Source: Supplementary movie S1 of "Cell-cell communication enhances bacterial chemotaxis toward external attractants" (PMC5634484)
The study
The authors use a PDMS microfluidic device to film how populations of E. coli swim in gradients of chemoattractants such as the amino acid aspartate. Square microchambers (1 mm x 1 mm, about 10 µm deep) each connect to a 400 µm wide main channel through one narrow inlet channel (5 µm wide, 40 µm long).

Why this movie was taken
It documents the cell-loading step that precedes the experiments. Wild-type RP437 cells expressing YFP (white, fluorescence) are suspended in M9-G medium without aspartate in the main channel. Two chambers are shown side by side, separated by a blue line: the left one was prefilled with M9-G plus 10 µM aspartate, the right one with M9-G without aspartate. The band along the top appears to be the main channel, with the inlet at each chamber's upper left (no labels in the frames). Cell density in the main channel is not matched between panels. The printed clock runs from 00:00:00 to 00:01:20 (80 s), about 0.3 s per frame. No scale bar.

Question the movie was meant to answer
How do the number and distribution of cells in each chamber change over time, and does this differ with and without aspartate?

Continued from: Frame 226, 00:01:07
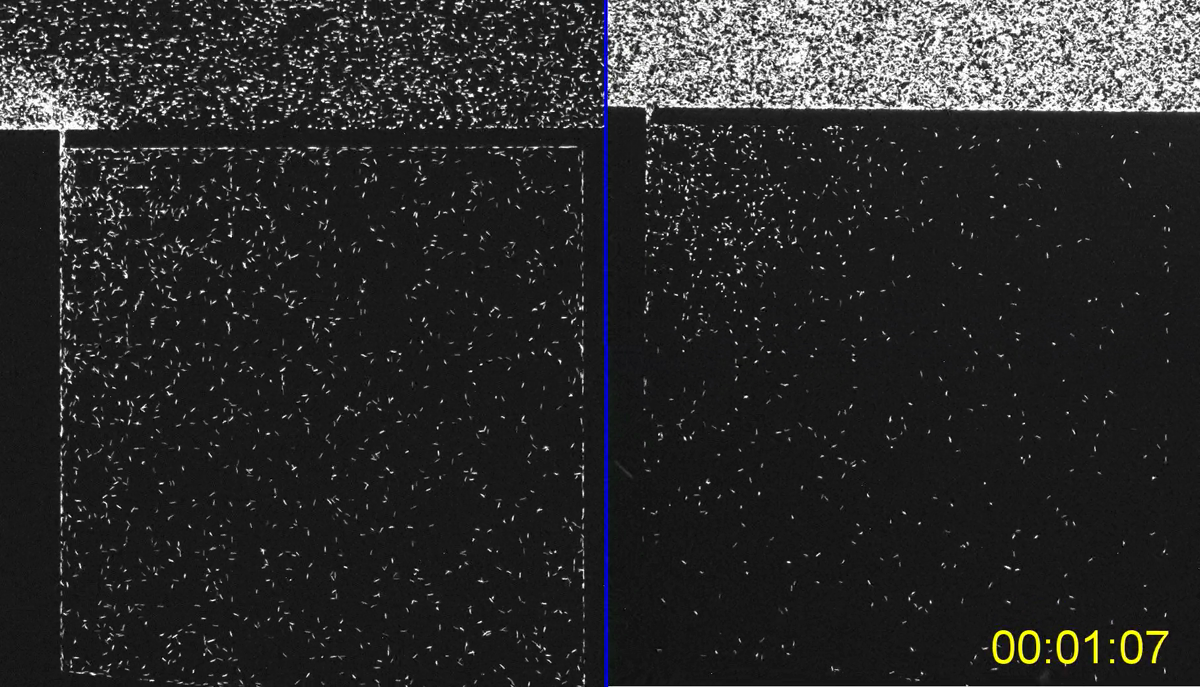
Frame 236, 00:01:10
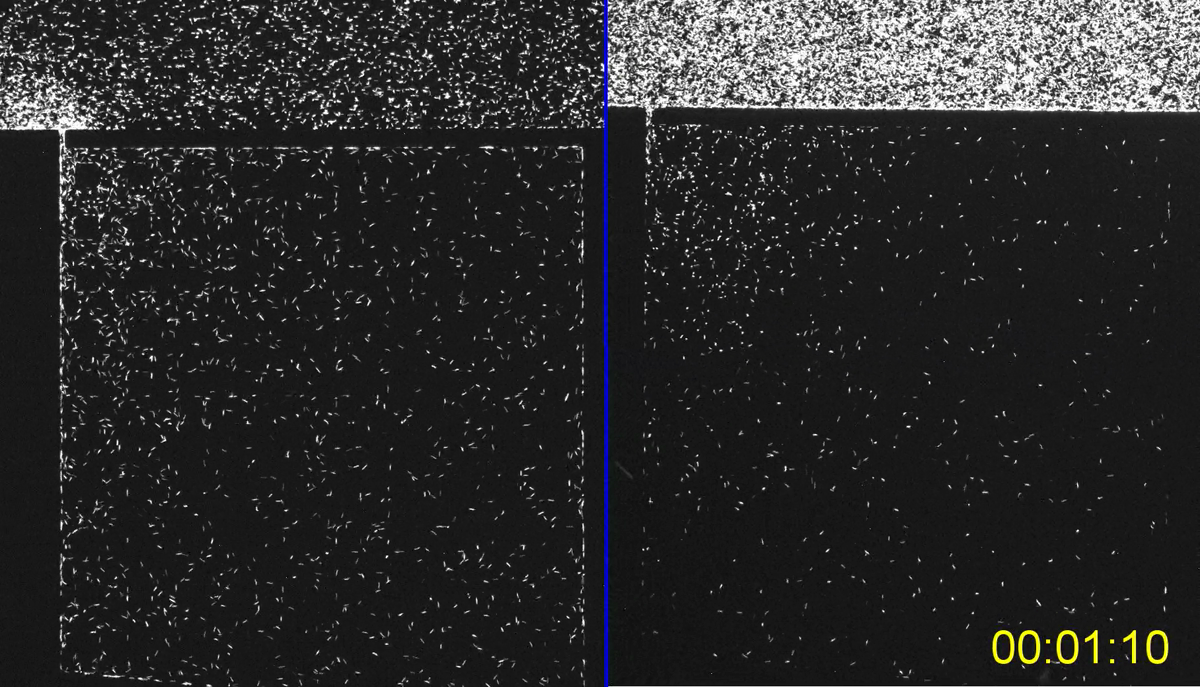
With aspartate, cells keep the inlet packed although flow continues to strip the mouth cluster, which is now clearly fainter than a few seconds ago. The queue at the mouth can therefore lose cells without starving the bottleneck. The chamber total barely changes over these 3 s, a pause too short to show that filling has stopped, and patches in the inlet corner only rearrange between the pillars.

Cell shape gives a clue to motility. Many left-chamber cells appear as streaks longer than a typical 2–3 µm *E. coli* rod, probably because they swim during the exposure. Without aspartate, many cells in the patch near the inlet look more compact than the streaked cells farther out, and many of these compact cells stay put. The patch therefore includes non-swimming cells that cannot disperse. They only creep away from the inlet at a few tenths of a µm per second, as slow inflow would carry them, so the patch partly records earlier loading rather than current entry.

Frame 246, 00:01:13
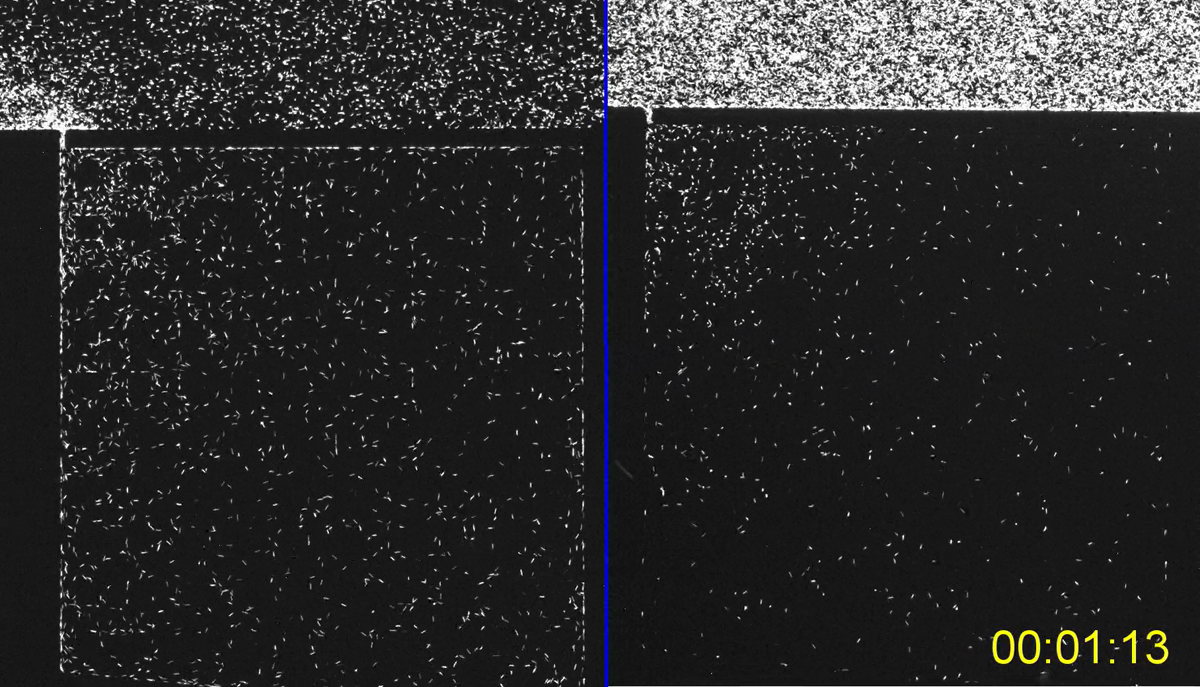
With aspartate, cells maintain entry while the mouth cluster stays reduced. The inlet stays packed. A rough estimate shows what this can deliver: if just ten cells in the 40 µm inlet swam inward at 20-30 µm/s, about 5-7 would enter per second. The net gain since the start, some 500 counted cells in 73 s, is about 7 per second, so inlet traffic at that scale suffices. Over these 3 s the count rises by only a few tens.

The mouth cluster is lopsided, with cells reaching farther along the channel on the side away from the chamber. Channel flow that way, about 22 µm/s, explains this: it should carry the aspartate plume and the swimmers downstream.

In the inlet corner, cells crowd around and between square support pillars, which gives the patches their gridlike edges. The turnover I inferred is therefore real movement through a lattice.

Without aspartate, cells keep the same sparse patch near the inlet, with no clear gain.

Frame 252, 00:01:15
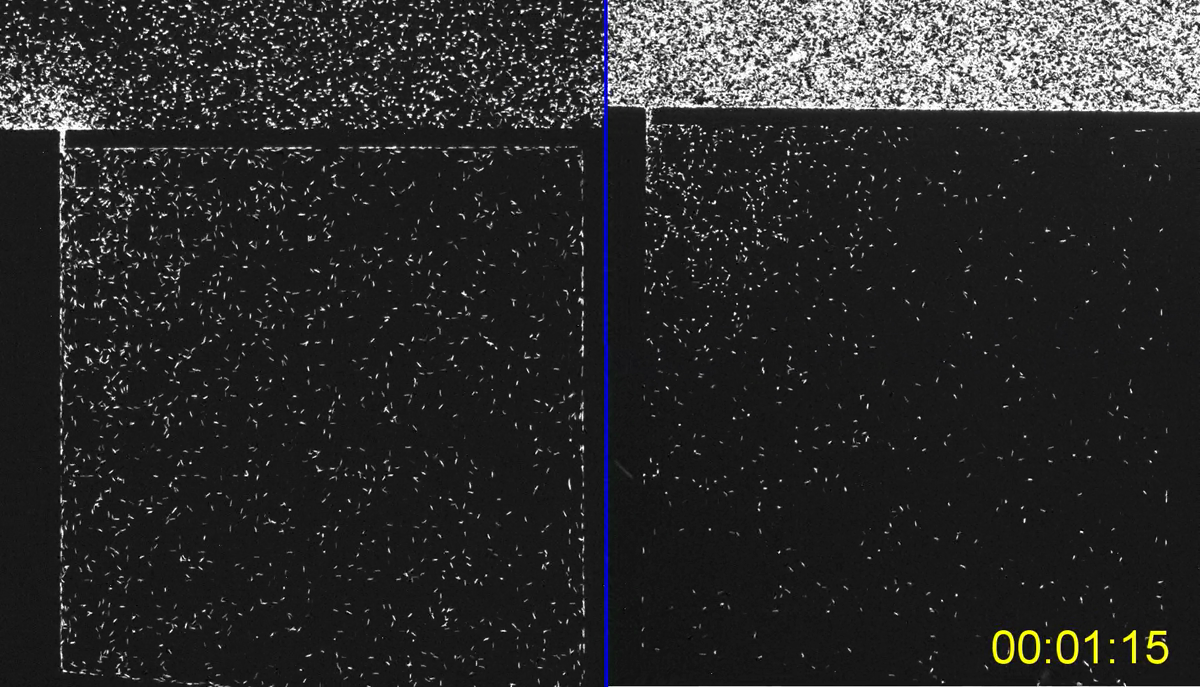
With aspartate, cells stay in the same recruiting state over these 2 s: they keep the inlet packed, while channel flow of about 20 µm/s holds the mouth cluster to a reduced reach of roughly 65 µm upstream. In the chamber, the crowd still thins away from the inlet corner, and 2 s adds too few cells to judge the far half.

Cell orientation offers a further clue. Away from the walls, the elongated cells point in many directions. They swim at about 36 µm/s, but their headings nearly cancel, leaving a mean drift of only about 1 µm/s in the far half. Run-and-tumble swimmers in nearly uniform aspartate should look like this once methylation has adapted them, although even chemotactic drift only weakly biases headings. Cells beside the walls instead lie mostly parallel to them, supporting hydrodynamic or steric capture of swimmers that meet a wall.

Without aspartate, cells keep the same inlet-side patch despite their crowded channel. Shifts within it are too small to show net entry or exit.

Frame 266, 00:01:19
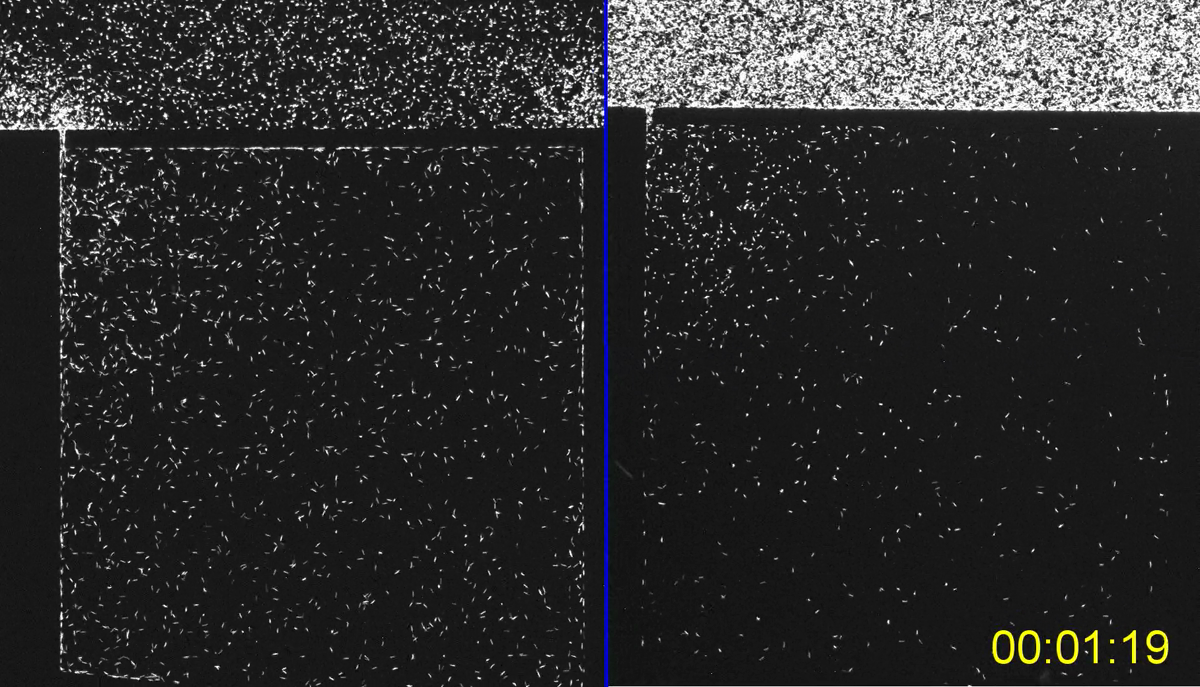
With aspartate, cells are still recruited to the inlet near the end of the movie, but flow has thinned the mouth cluster to about three quarters of its signal at 00:01:02. Filling continues: counted cells rise from about 1,420 to 1,465 over these 4 s, including in the far half, while the inlet-corner crowd itself gains little.

Farther along the same channel, cells appear at the opposite end of the view and become denser by the second. The flow runs from that end toward the inlet, so it is probably carrying in cells gathered around a neighbouring leaking chamber. A weaker crowd was there at the start, when flow was also strong, and it faded as the flow slackened, as this explanation predicts.

Without aspartate, cells keep the same patch near their inlet, with no clear gain. Overall, a far more crowded channel leaves this chamber sparser, while aspartate coincides with a focus at the mouth and a fuller chamber. That supports chemotaxis raising cell supply to the bottleneck, with wall-following and run-and-tumble motility then spreading entrants. Unmatched densities, unknown loading history and unmatched channel flows still limit the comparison.

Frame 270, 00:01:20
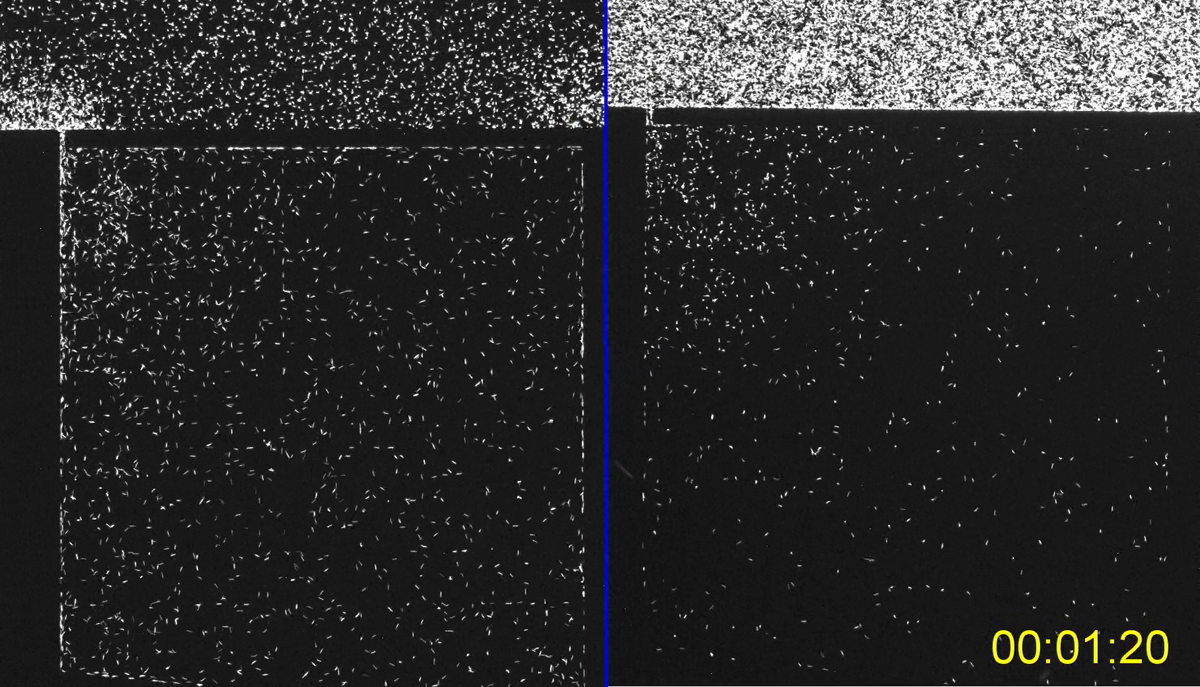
With aspartate, cells finish the movie still crowded at the mouth, though the cluster remains reduced by the channel flow. Over this last second the inlet thins briefly and begins to refill, as it did around 00:01:02. Each cell has time for only about one run, some 20–40 µm at the speeds seen here, before its next tumble, so the population cannot visibly redistribute across a millimetre-wide chamber.

Cells again line the inlet-side wall thickly just inside the inlet, so the wall-side crowd keeps fluctuating. The sharp-edged gaps in that crowd are support pillars. The second crowd farther along the channel persists, which fits cells being carried in from another leaking source out of view, though none is visible.

The chamber now holds about 1,470 counted cells, against 890 at the start, and its far half has doubled. Without aspartate, cells keep their sparse inlet-side patch, and the count has risen only from about 620 to 670. A dense supply alone therefore did little to fill this chamber within 80 s.

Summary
*E. coli* cells swim by run and tumble. From other work, aspartate binding to Tar suppresses tumbling, so runs up the gradient lengthen. Here, aspartate probably leaks through the left inlet and recruits cells to its mouth. At 00:00:00 cells already crowd there. They enlarge the cluster as channel flow slackens, hold it at roughly 90-110 µm until about 00:01:00, then lose about a quarter of its signal as flow away from the chamber side returns at 20-26 µm/s. Apart from several gaps of about a second or less, the inlet stays packed, probably limiting entry.

Inside, counted cells rise steadily from about 890 to 1,470, a net 7 per second. Entrants run along the walls at 35-40 µm/s, mostly away from the inlet, and spread between square support pillars. Without aspartate, cells in a far denser channel form no visible mouth cluster, and the count rises only from about 620 to 670. About a third of the cells in that inlet-side patch do not swim.

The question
With aspartate, cells increase by about two thirds over 80 s. They stay densest in the inlet corner and along the adjoining wall, yet the far half doubles, from about 240 to 500, so the distribution becomes more even. Without aspartate, cells increase by only about 8% and remain concentrated toward the inlet. The frames at 00:00:00, 00:00:39 and 00:01:20 show this best.

The movie answers the question for these two chambers: the difference in net filling is clear, and the net gain shows that entries outnumber exits. Counts are approximate where cells overlap, gross entry and exit are not separated, loading history is unknown, and there is one chamber per condition. The unmatched channel supply favours the control, so it cannot explain the difference. Non-swimming cells creep away from both inlets, at least as strongly without aspartate, so slow inflow cannot explain it either.

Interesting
First, without aspartate, many compact cells near the inlet do not swim but creep inward at about 0.1-0.4 µm/s, more slowly with distance. Slow seepage through the inlet probably brought them in, which would make the patch partly a record of fluid entry. Confidence is high for the non-swimmers, moderate for inflow. Passive beads would test it.

Second, with aspartate, wall swimmers heading away from the inlet outnumber those returning, while without it the two directions are about equal. A strong supply of entrants beside the wall may suffice, but an inward aspartate gradient could also bias them. Confidence is high for the asymmetry, low for its cause. Compare smooth-swimming *cheY* and *tar* mutants loaded directly at matched densities.

Third, cells form a second crowd at the far end of the left channel. It is present at the start, fades as flow slackens, and returns with the flow by 00:01:20. Flow probably carries it from a neighbouring leaking chamber. Confidence is high for the crowd, moderate for transport by flow, and low for the source. Widen the view and image a tracer dye in the chambers.

